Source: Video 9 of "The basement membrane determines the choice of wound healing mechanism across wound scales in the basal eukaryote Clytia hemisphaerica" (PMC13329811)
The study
The authors wound the single layer of large, flat epithelial cells (about 50 µm across) covering the top of the bell of the transparent jellyfish Clytia hemisphaerica. They film live animals and compare how wounds of different types and sizes are dealt with, from holes within one cell to large tissue gaps.

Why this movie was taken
It is the basic description of a "small" wound, a gap between cells about 1 to 3 cell widths across. Such wounds are made by scratching the bell or pressing it gently, so the sheet tears and its edges pull apart, exposing the basement membrane in the gap with very little cell death. The caption mentions no inhibitor. It is a single-panel, greyscale DIC time-lapse of a live medusa; there is no fluorescent marker. Frames are 11 s apart (123 frames, about 22 min in all), played at 7 frames per second. No clock is printed, and the time since wounding at the first frame is not stated. Scale bar 50 µm.

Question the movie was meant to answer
What do the cells at the edge of a small wound do over time, and what happens to the gap and surrounding tissue?

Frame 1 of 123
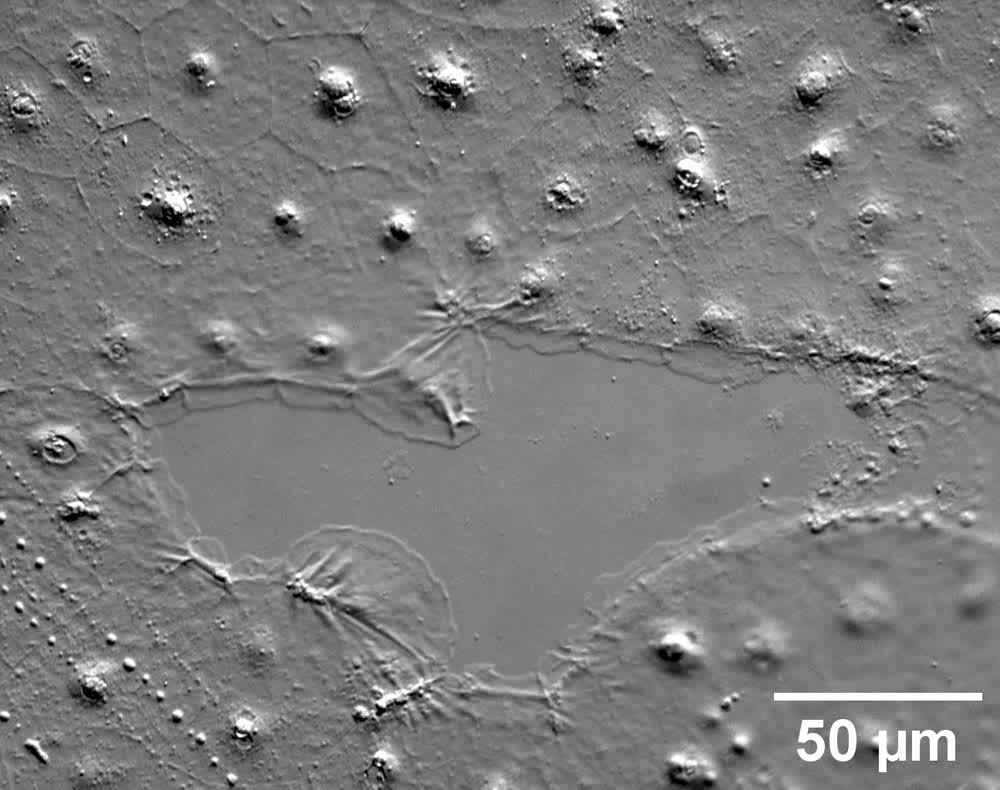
The exumbrella of *Clytia* is covered by a single sheet of very flat epithelial cells lying on basement membrane over the transparent jelly (mesoglea). Each cell is so thin that its nucleus and surrounding organelles bulge up as a mound, while neighbours meet at faint polygonal junctions. Intact, the sheet is a continuous barrier held under mutual tension. Here it has torn, leaving a gap about 170 µm long, roughly three cell widths, floored by smooth, nearly bare matrix. The movie asks how the marginal cells close it: by crawling over the matrix, by pulling the margin shut with a contractile actomyosin cable, or both.

The cells have already begun to respond. Along much of the margin they spread thin, scalloped veils with crisp leading edges, the form of lamellipodia, which in other cells are pushed out by branched actin polymerisation. Most are only a few micrometres deep, but one cell on the lower margin has a fan tens of micrometres across. Behind the veils, ridges run along the edge and folds radiate from several puckered points, so the margin is probably gathered or under uneven tension. The ridges could be recoiled, folded membrane or a contractile cable; DIC cannot tell. Granular debris at one corner suggests limited local damage.

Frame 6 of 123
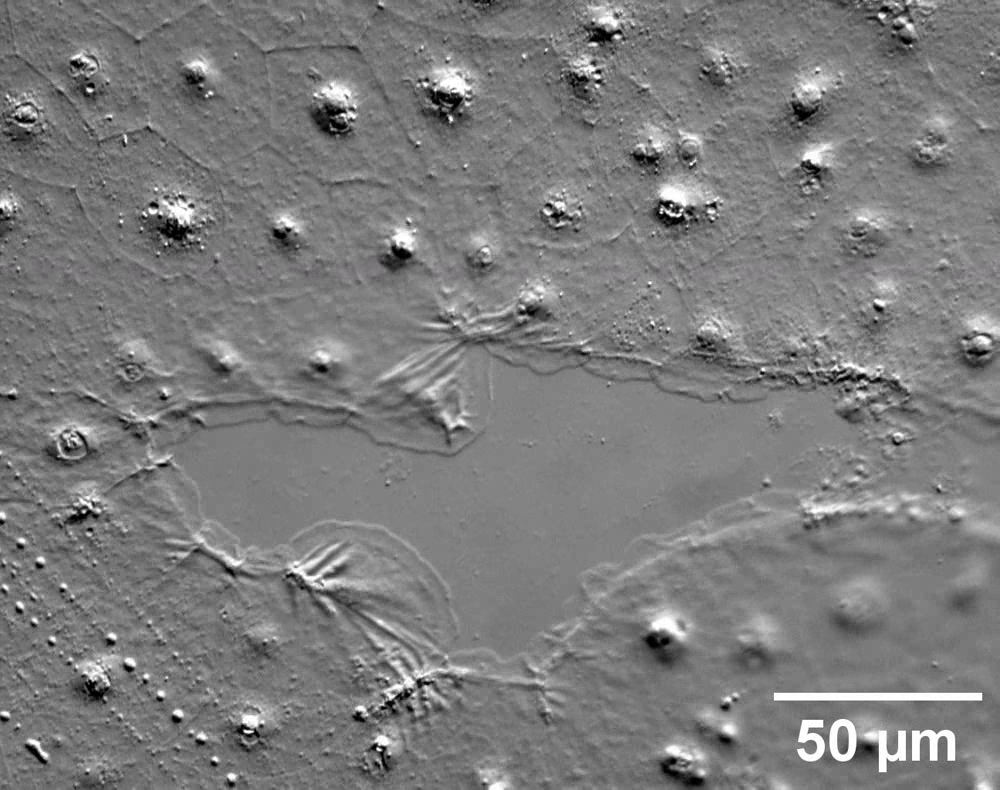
The margin cells are closing the gap by crawling, and the sheet behind is already coming with them. In under a minute most of the margin has advanced a few micrometres over the matrix. The lamellipodia along the right half of the upper margin have widened into overlapping scallops, and those on the lower right margin now reach further in. The large lower fan barely advanced, so the cells' protrusions are not all moving at the same pace.

Nuclear mounds above, left of and below right of the gap shifted roughly 2–5 µm toward it, some several cells back, while specks on the exposed matrix moved much less. This convergence argues against simple drift, and suggests force passes through intact junctions into neighbouring cells. Lamellipodial traction is probably one source, but a contractile edge or compressed surrounding cells re-expanding could contribute. The upper-left ridge moves in with its cells, which does not separate these options.

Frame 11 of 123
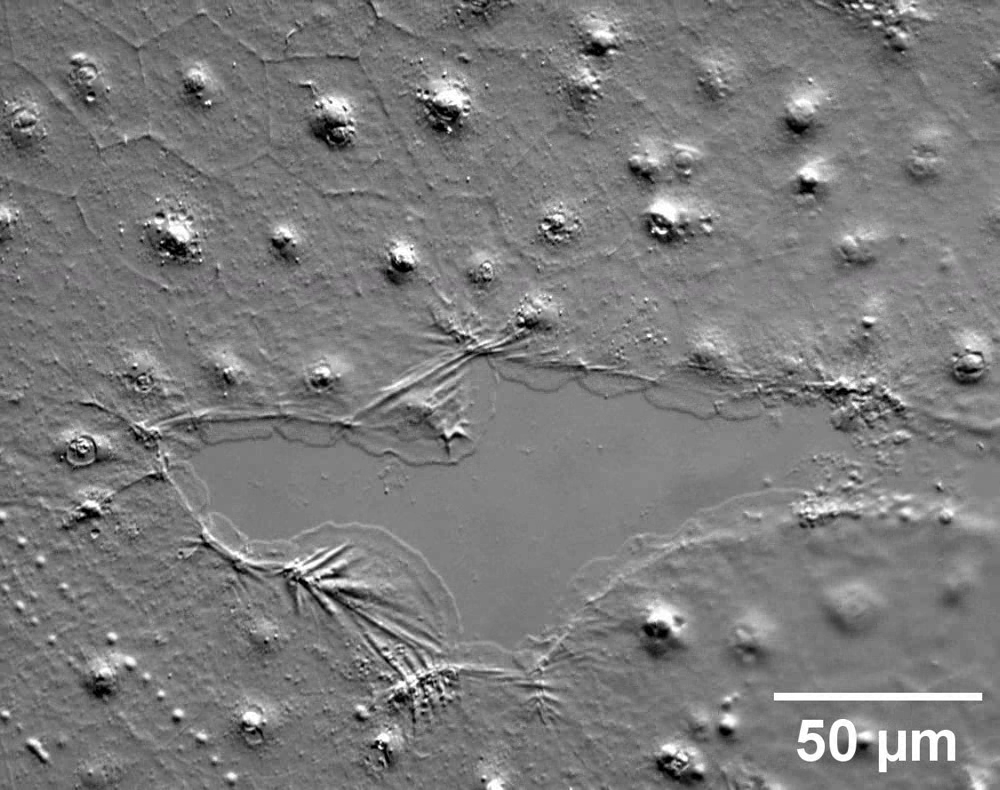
The wound margin is coming under tension while its lamellipodia keep crawling. The wavy ridge behind the veils has sharpened into thin, nearly straight or gently arched segments strung between puckers, clearest at upper left, along the left end and at upper right. The loose folds at the upper pucker have drawn into a narrow band running behind the protruding cell, and fine wrinkles now converge on the debris-laden right corner. This strengthens the case for a contractile, probably actomyosin, cable, though slack margin pulled straight by crawling cells could look similar.

Ahead of this line, the upper lamellipodia advance about 4 µm in 55 s as flat, overlapping scallops. The exposed matrix, however, itself slides about 1.5 µm toward the lower margin, probably because the bell shifts or its jelly deforms. Measured against the matrix, first-row upper nuclei and the lower margin each advance about 2 µm. The lower sheet and its big fan look still only because the matrix slides under them. Cells remain mechanically coupled, and both sides are closing.

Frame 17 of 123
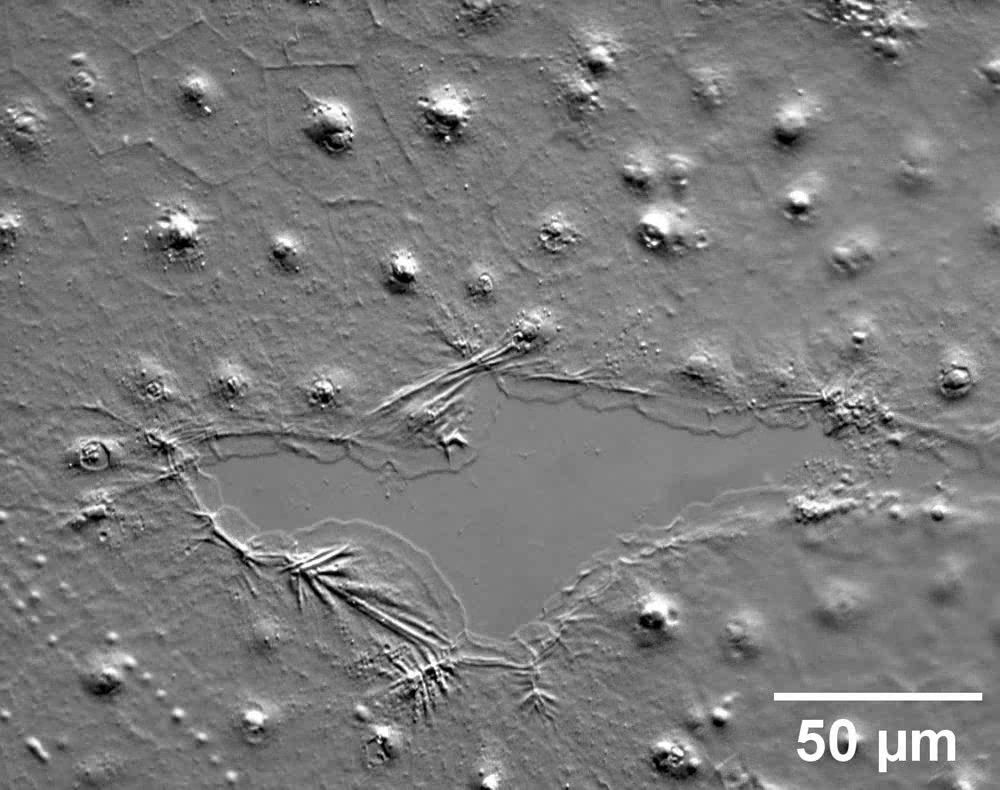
The upper part of the sheet is moving together with its edge: the lamellipodia advance about 4–5 µm in 66 s and the ridge behind them about 3.5 µm, so the cells are not simply extending veils ahead of a stationary body. First-row nuclei there follow by about 3–3.5 µm, while many at upper left several rows back move only about 2 µm, and about 1 µm of all this is shared by the sliding matrix. That gradient fits pulling from the margin, with the cells behind stretching toward the gap. The left and right ends also draw inward, the lower right cells advance with broader overlapping veils, and the lower left margin creeps about 2 µm over the matrix, although its big fan hardly shifts in the field.

Tension looks patchy. Straight strands are clearer where they enter the right debris corner, but the upper left ridge has softened into finer lines instead of tightening further, which weakens the case for one continuous cable. Crawling traction plus local contraction probably explains the movement best; without an actin or myosin marker, this remains inference.

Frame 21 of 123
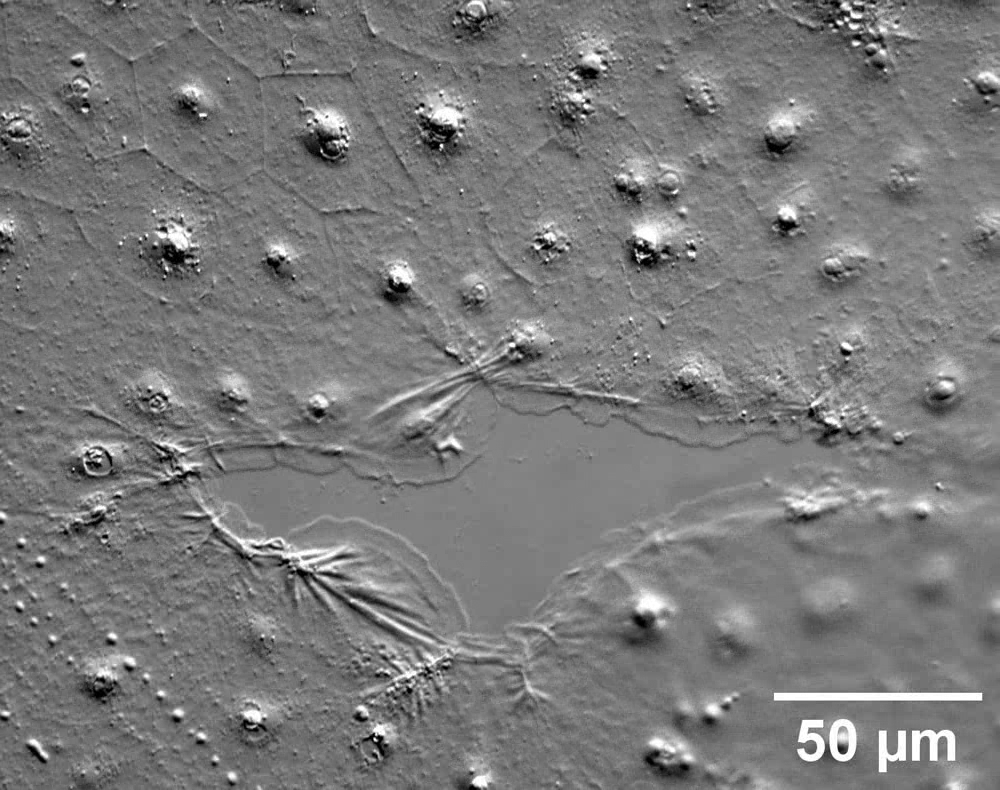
The two margins are converging fast in the right half of the wound, where the gap between opposing lamellipodia narrows from roughly 16 to 11 µm in 44 s. In the field the upper cells seem to do most of this, but the matrix itself slides about 1 µm toward the lower margin and about 1 µm sideways. Against the matrix, the upper veil advances about 2.5 µm and the lower right one about 2 µm, so both sides contribute. The upper left lamellipodia have merged their scallops into a smoother front, and the lower fan creeps forward by only about a micrometre.

Nuclei several rows back at upper left move about 2 µm, but roughly half of that is the shift they share with the matrix, probably a bell movement. First-row nuclei move about 3 µm, so the gradient from margin to rear persists and still fits pulling from the edge.

The lower pucker has drawn from a rosette into a narrow row of short folds, perhaps as gathered membrane is taken up. Softer folds at the upper pucker could be a focus change.

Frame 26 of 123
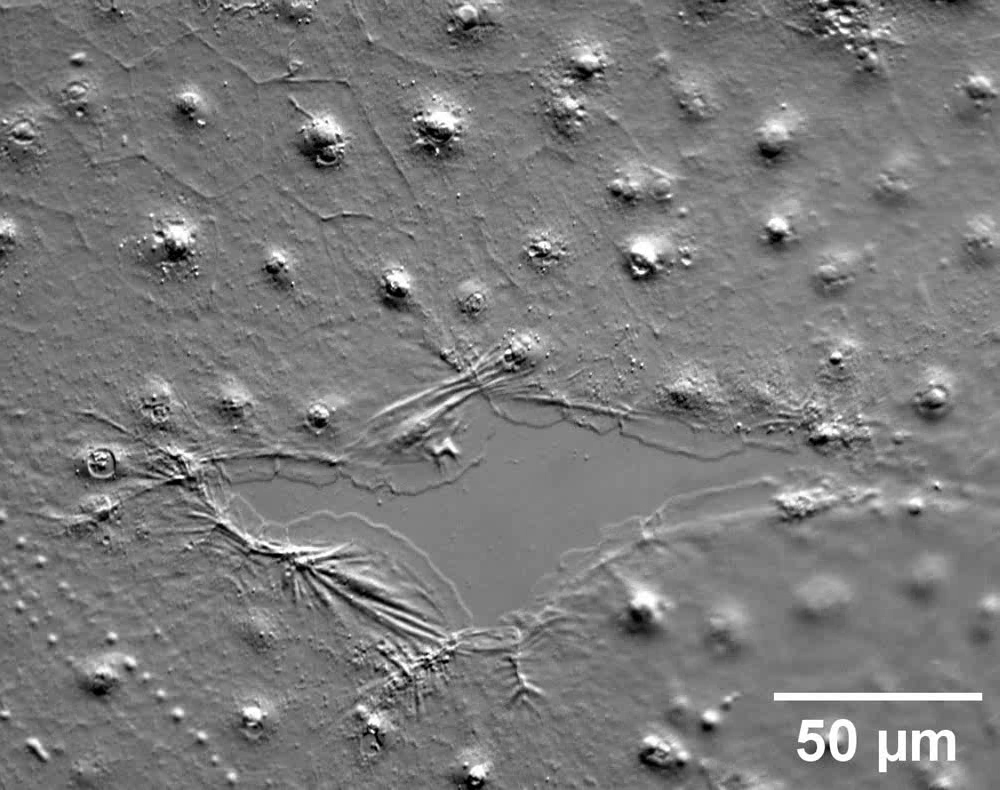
The right half of the wound keeps closing: opposing lamellipodia there are now roughly 7 µm apart, down from about 11 µm 55 s earlier. Upper veils advance about 3 µm in the field, with the ridge and first-row nuclei following by 2–3 µm. The lower right cells contribute almost as much once the matrix is taken as the reference, because it slides a little under 1 µm toward them and sideways; their veils beside the lower notch extend over it. The big lower fan stays nearly still in the field.

Upper right nuclei several rows back move about 2–3.5 µm, while those at far upper left move about 1.5 µm or less. The coupled movement is therefore partly regional, with a small whole-tissue shift added, as the slower but continued slide of specks on the matrix shows. Pulling by the nearby margin, with some re-expansion behind it, probably explains the remainder.

The upper pucker's folds are crisp again, so their earlier softening was focus rather than relaxation; no ridge clearly shortens here, leaving a contractile cable unproven.

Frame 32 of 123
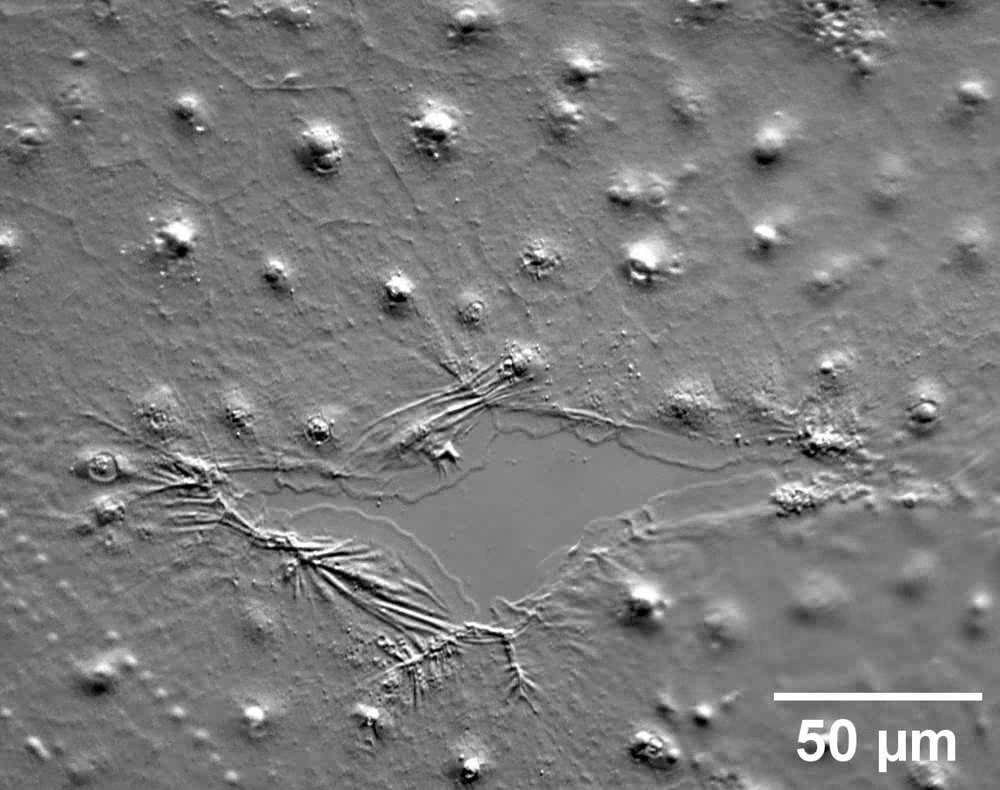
The wound is now closing in from both ends, turning its tapered arms into slits while the middle stays open. The opposing lamellipodia on the right narrow from about 7 to 3–4 µm apart in 66 s, but I see no clear contact yet. On the left, the upper cells' merged veil descends toward the lower fan, roughly halving their separation, while the fan's own edge advances only about 1 µm.

The exposed matrix has stopped sliding, so movement can now be read directly. First-row nuclei above the left arm move about 2–3 µm toward the gap, against 1–2 µm several rows back, and the lower margin moves up by about 1.5–2 µm. Cells near the edge are therefore probably being stretched by pulling from the margin, rather than carried as a rigid sheet.

The left pucker also slides inward by about 2 µm, and at the lower notch two loose lines draw into one shorter, thicker ridge as the branching folds beneath sharpen. This suggests local gathering of the margin, perhaps by actomyosin contraction, though crawling neighbours could also bunch slack membrane; a continuous cable remains unproven.

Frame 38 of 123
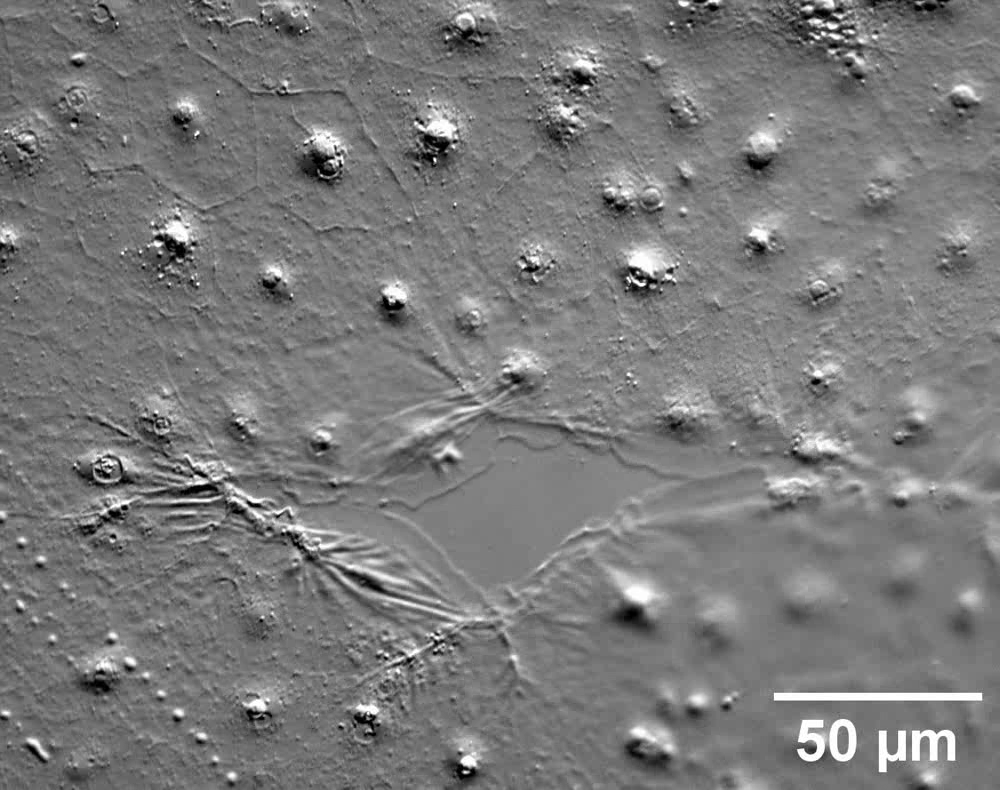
The wound's two tapered arms are now sealing, as lamellipodia from opposite margins appear to meet and zip inward. On the right, the upper and lower veils come together from the debris corner inward over about a minute, and on the left the upper veil reaches the big lower fan. The still-bare matrix shrinks from roughly 110 to 65 µm long. A thin line remains along the right-hand contact, so the veils have probably abutted or overlapped; DIC cannot show whether new junctions have formed.

The cells behind keep coming. The debris clumps on either side of the right arm draw about 3 µm closer, and first-row nuclei above the left arm and at upper right move 2–3.5 µm, against mostly 1–2 µm or less farther back. The lower right margin smooths from ragged veils into a straighter edge, and the lower notch fills by several micrometres. Straightening fits line tension, but crawling could also even out the edge. The softer folds partly reflect a focus shift, so they do not show relaxation.

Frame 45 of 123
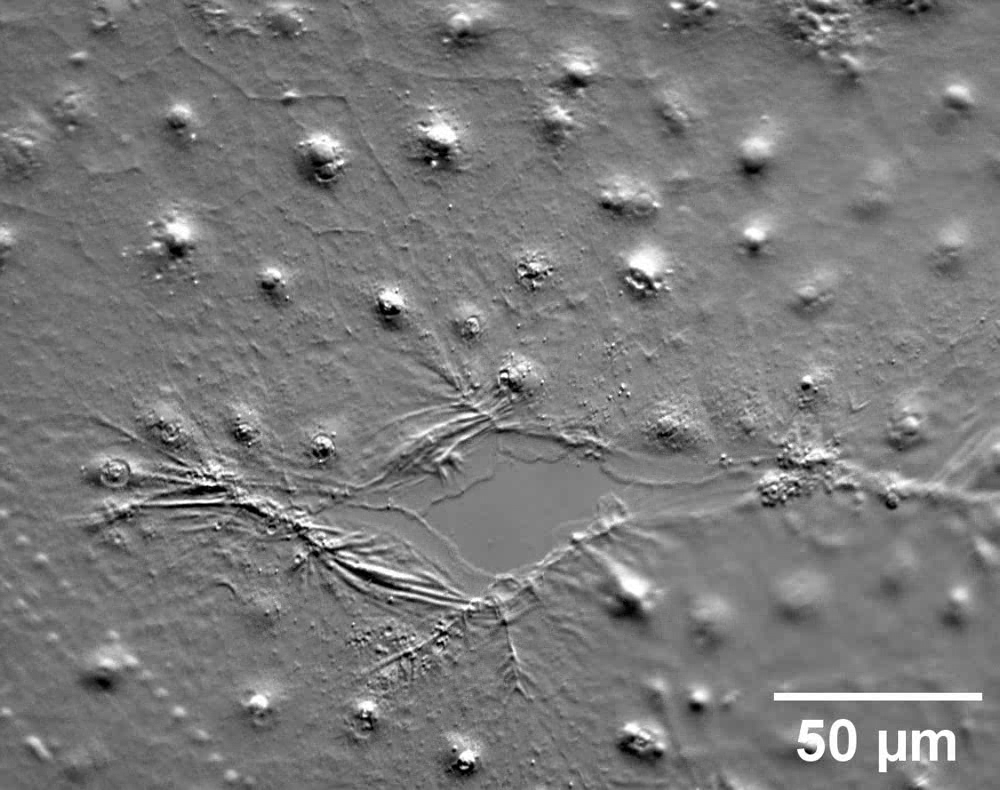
The remaining hole is now being closed from all sides, with the lower sheet advancing as fast as much of the upper one. Over about 77 s the bare matrix shrinks from roughly 65 to 45–50 µm long, and its widest part from about 32 to 25 µm. The upper right ridge advances about 3 µm with its veils, the rest of the upper margin 1.5–2 µm, and the lower notch about 2–2.5 µm, with the nucleus just behind the lower right margin following by about 1.5 µm. Nuclei at the left end slide inward by 1.5–2 µm and those beyond the right arm by 2–3 µm, so the wound is also shortening along its length. Nuclei farther back above shift about 1 µm, so displacement is again concentrated near the margin.

In the right arm the debris clumps draw closer, but the upper veil's edge remains a crisp line across the contact. The opposing cells have probably overlapped, without yet resolving into a visible shared junction. A small rounded lobe on the lower margin beside this contact suggests local protrusion continues. The lower folds persist and no ridge clearly shortens, so crawling with coupled sheet movement remains the simplest reading.

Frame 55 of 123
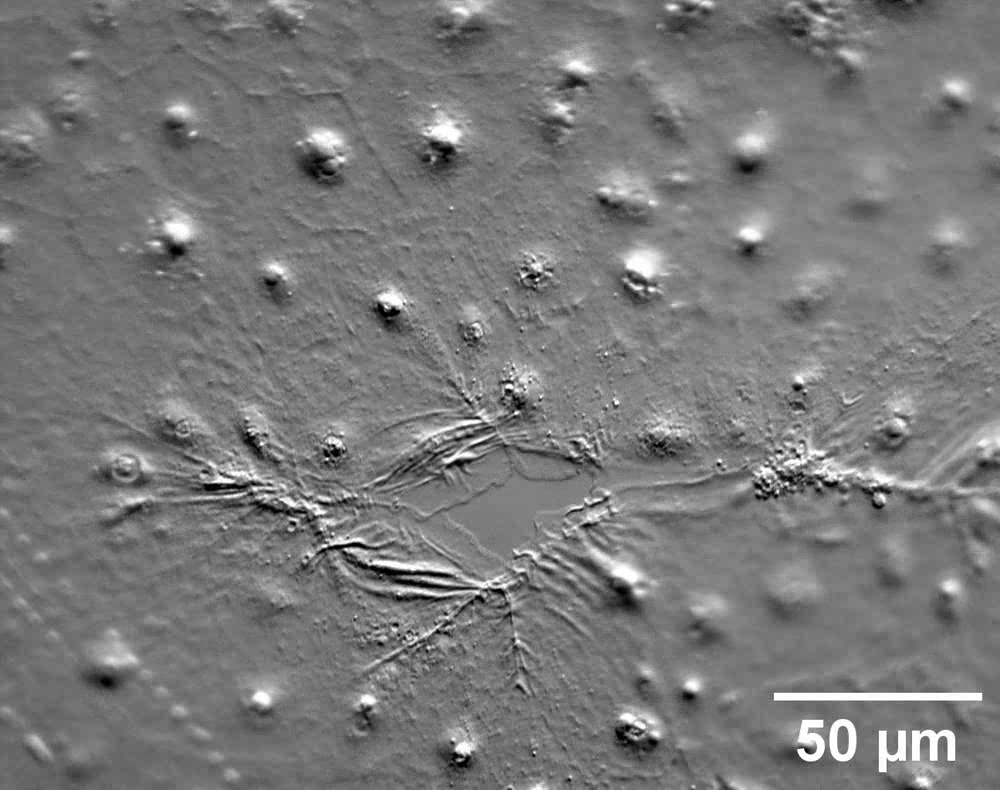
The hole is still shrinking from all sides, and the lower sheet now leads. Over 110 s the bare matrix narrows from about 25 to 15–18 µm and shortens by roughly 10 µm. The lower notch and its folds rise about 3–4 µm, the nucleus behind the lower right margin follows by 3–4 µm, and some nuclei farther below move 2–3 µm. The upper ridge advances about 2 µm on average, most at its right end, while its veils crawl further ahead, and most distant upper nuclei barely shift toward the wound.

Cells at both ends also slide inward by about 3 µm, and the opposing debris clumps merge, so the right arm is being drawn shut.

Fine wrinkles now fan back from the lower right margin, roughly perpendicular to it, and that margin and the upper ridge shorten slightly. This suggests gathering along the edge, making local contraction more plausible than I allowed earlier. However, geometric crowding as the crawling margins converge could do the same, and sharper focus accentuates the wrinkles.

